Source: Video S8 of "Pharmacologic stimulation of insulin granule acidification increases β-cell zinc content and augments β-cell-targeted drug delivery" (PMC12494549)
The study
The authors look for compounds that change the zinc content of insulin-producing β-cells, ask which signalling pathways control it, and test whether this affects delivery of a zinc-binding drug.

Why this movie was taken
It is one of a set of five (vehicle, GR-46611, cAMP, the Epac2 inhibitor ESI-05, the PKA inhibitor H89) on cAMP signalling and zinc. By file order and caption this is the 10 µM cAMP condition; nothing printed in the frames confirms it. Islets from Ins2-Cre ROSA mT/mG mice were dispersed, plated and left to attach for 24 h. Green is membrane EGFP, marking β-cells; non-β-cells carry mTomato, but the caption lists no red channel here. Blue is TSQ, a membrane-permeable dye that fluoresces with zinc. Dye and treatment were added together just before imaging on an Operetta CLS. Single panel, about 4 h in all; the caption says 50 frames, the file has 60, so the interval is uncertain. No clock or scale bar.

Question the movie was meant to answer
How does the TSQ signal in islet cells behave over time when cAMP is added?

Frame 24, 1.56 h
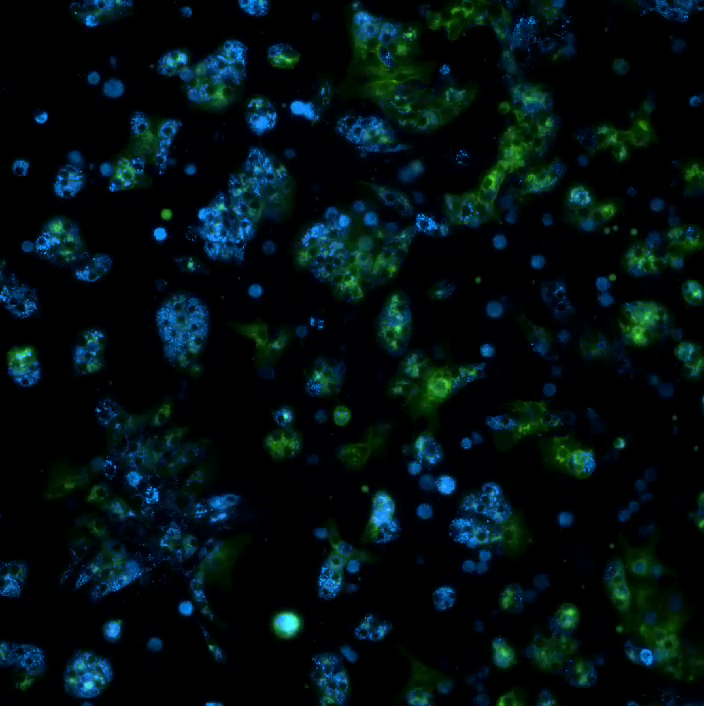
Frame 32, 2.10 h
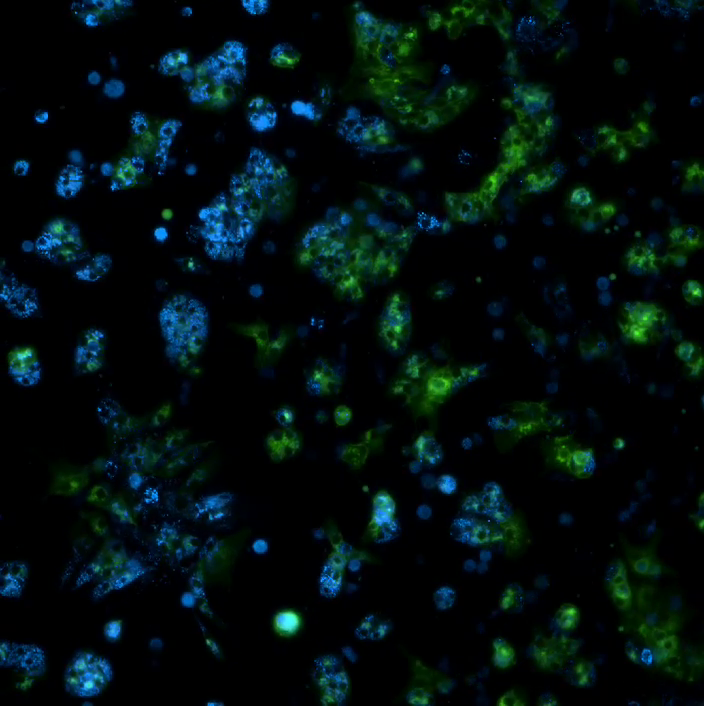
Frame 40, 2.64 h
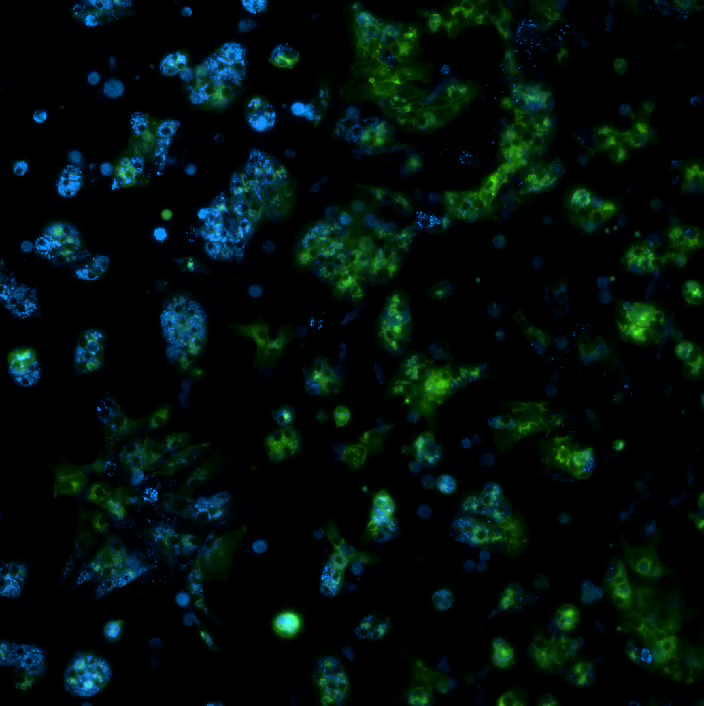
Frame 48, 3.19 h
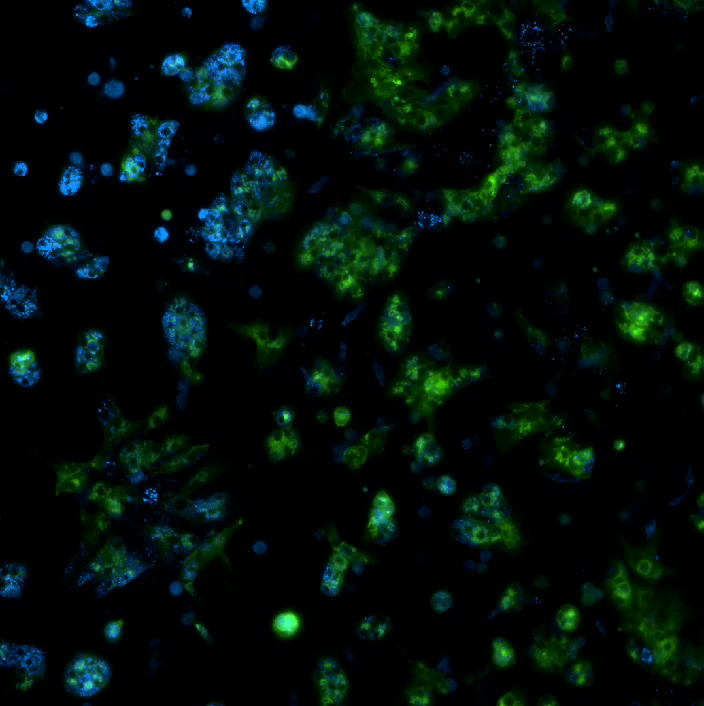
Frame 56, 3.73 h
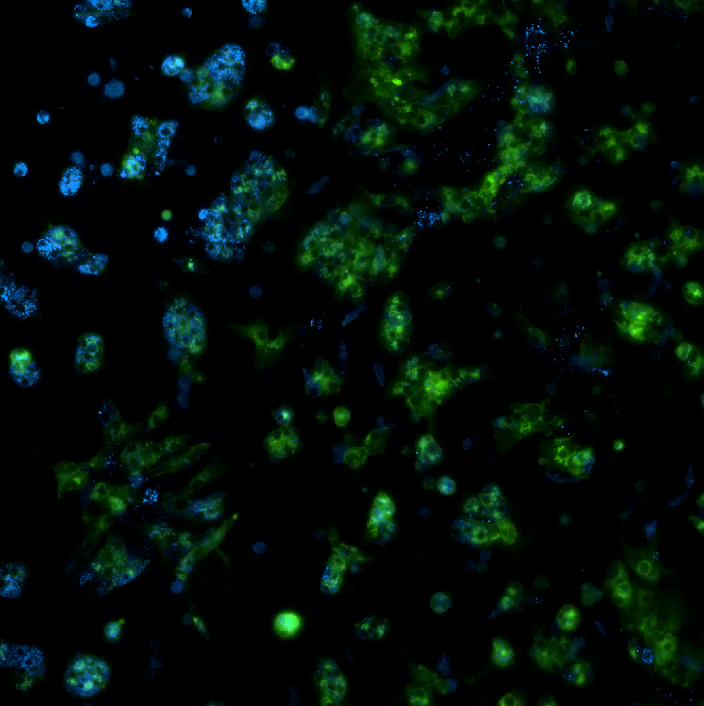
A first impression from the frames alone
Vesicular TSQ brightens while the diffuse signal of the same cells disappears. Seen: the haze in this group thins while discrete puncta sharpen and brighten, to about three times their 2.10 h level by 3.73 h according to the notes, inside the region of strongest TSQ loss. Inference: zinc or dye moves into, or is retained by, a vesicular compartment such as lysosomes or zincosomes as a cytosolic or protein-bound pool empties. Opposite trends in one place argue against simple bleaching or dye washout affecting all pools equally.

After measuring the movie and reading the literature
Zinc-dye specks appear as cell haze fades
In one patch of islet cells treated with cAMP, small zinc-dye specks multiply after the cells' diffuse dye signal has faded, and similar specks increase in two other fading films, but nothing shows what the specks are or that zinc moved into them.

What cannot be tested comes first. No film includes TPEN, a lysosome or insulin label, a z-stack or, in this one, the red channel. What the specks are, whether they hold zinc, and which cells own them stay open.

The first reader saw a real event, in one group. Diffuse TSQ falls from 31.9 at frame 15 to 0.8 at frame 56, while bright spots go from 17 to 53 between frames 32 and 56. Summed spot signal rises fourfold but the median spot only 1.24-fold: 'three times brighter' is really more detectable spots. Total blue in the box rises after frame 44, so uncovering is not the whole story there. Green sharpness beside the group is steady; a local height change is not excluded.

The handover is not supported by timing. Most haze is lost between frames 15 and 36, when spots dim or stay flat; they recover afterwards. Two pools with separate kinetics fit better than one emptying into the other. Spots in this group shift or turn over within about six frames, which suits live vesicles or a creeping cell. Spots in the bafilomycin and ESI-05 films are much slower, so aggregate or debris remains a serious rival.

Spots on dark background multiply in 3 of 3 fading films: this one, ESI-05, and GR-46611 plus bafilomycin. Vehicle and GR-46611 films show no comparable rise; H89 doubles at low counts. So the effect follows the collapse of bulk signal rather than cAMP. Three measurements weaken this. Counting needs a dark background, which fading supplies. Within EGFP-poor pixels, vehicle and H89 counts also climb (25 to 66, 7 to 37). And most spots in the fading films lie in EGFP-positive pixels by a rough mask, so the EGFP-poor setting describes this group, not a rule. Spots increasing with bafilomycin (one film, with GR-46611) disfavour acid trapping if the drug acted.

The paper plots the loss of mean TSQ under cAMP, ESI-05 and bafilomycin (Figs 4G, 5D) and shows dim cAMP and ESI-05 fields (Fig. S9A). I found no mention of spots in the passages read. The nearest opened paper shows cAMP raising lysosomal, TPEN-sensitive zinc in astrocytes. What is left as new is narrow: late TSQ spots alongside bulk loss in islet cultures.

Verdict: observation confirmed; 'opposite trends' and 'not simple bleaching' supported (4 of 4 other films do not fade); transfer into vesicles untested and poorly timed. The practical lesson is that a field-mean TSQ curve can mix pools with different kinetics.

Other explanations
1. Mostly uncovering of spots already loaded, about 20%. For: unchanged median height, and punctate signal already rising in a vehicle patch (1% top-hat 80 to 152). Against: net late gain in total blue of the main group.
2. Dye aggregate, Zn-TSQ precipitate or debris, taken up or settling, about 20%. For: late appearance, specks outside visible cells, slow spots in S5 (68% rematch after 9 frames) and S9 patch (42%). Against: clustering in cell-like patches; main-group spots move; empty box has none.
3. Transfer of zinc from the diffuse pool into lysosomes/zincosomes, about 10%. For: late net gain. Against: most haze is lost (frames 15-36) while spots dim or stay flat; they rise afterwards.
4. Focus or flattening, about 5%. For: single plane. Against: steady green sharpness; recurrence.
Acid-driven dye trapping or V-ATPase loading is disfavoured, not excluded: spots multiply in 1 of 1 bafilomycin movie, which also contains GR-46611, and drug action in those cells is assumed.
Uniform bleaching is excluded as the whole cause: 4 of 4 other movies without cAMP, ESI-05 or bafilomycin do not fade, and main-movie retention runs from 0.96 (left) to 0.16 (right).

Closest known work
Nearest, opened: PMC7280249. Astrocytes given 300 µM cAMP or 10 µM cilostazol for 1 h show more particulate FluoZin-3/Zinpyr-1 zinc, mostly with LysoTracker and blocked by TPEN; cytosolic zinc also rises. Same: cAMP and punctate zinc-dye signal. Differs: cell, dye, dose, no loss of the diffuse pool, zinc tested. Left as new: only that late TSQ spots accompany loss of bulk TSQ in islet cultures, in 3 movies.
PMC4318799 (opened): disulfiram puts zinc into endo-lysosomal puncta in MCF-7 within 10 min; fast, ionophore-like.
PMC6177427 (opened): FluoZin-3 AM localises non-specifically to cytosol and several vesicle types; lysosomes proposed as temporary zinc stores.
PMC10141224 (opened): TSQ compared with other probes, which report different pools.
PMC13771970 (opened): Zinquin forms a ternary protein-zinc complex; the same has been proposed for TSQ, so diffuse signal can be protein-bound zinc.
PMC12494549 (opened): source paper.
PMC3257720 (abstract only): Zinquin-positive vesicles in airway cells.

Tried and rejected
Uncovering alone: rejected for the main group only (total blue and summed spot signal rise); it may explain much of the field-wide counts. Gross focus change and drift: not seen. Constant autofluorescence: rejected for the group (0 peaks at frame 1). Specificity to cAMP: rejected (S5, S9). Specificity to EGFP-poor cells: not supported (66%, 88% and 90% of dark-background spots are in EGFP-positive pixels in main, S9 and S5, rough mask). General motion of spots as proof of vesicles: not supported, since S5 and S9 spots are slow. Spatial coupling of loss and spots: present in main (tile rho -0.41, p about 0.001), absent in S9 (-0.05), reversed in S5 (+0.30), so no general link. Early dark-background spots (118 at frame 1 in main) come before dye loading and were not used as evidence.

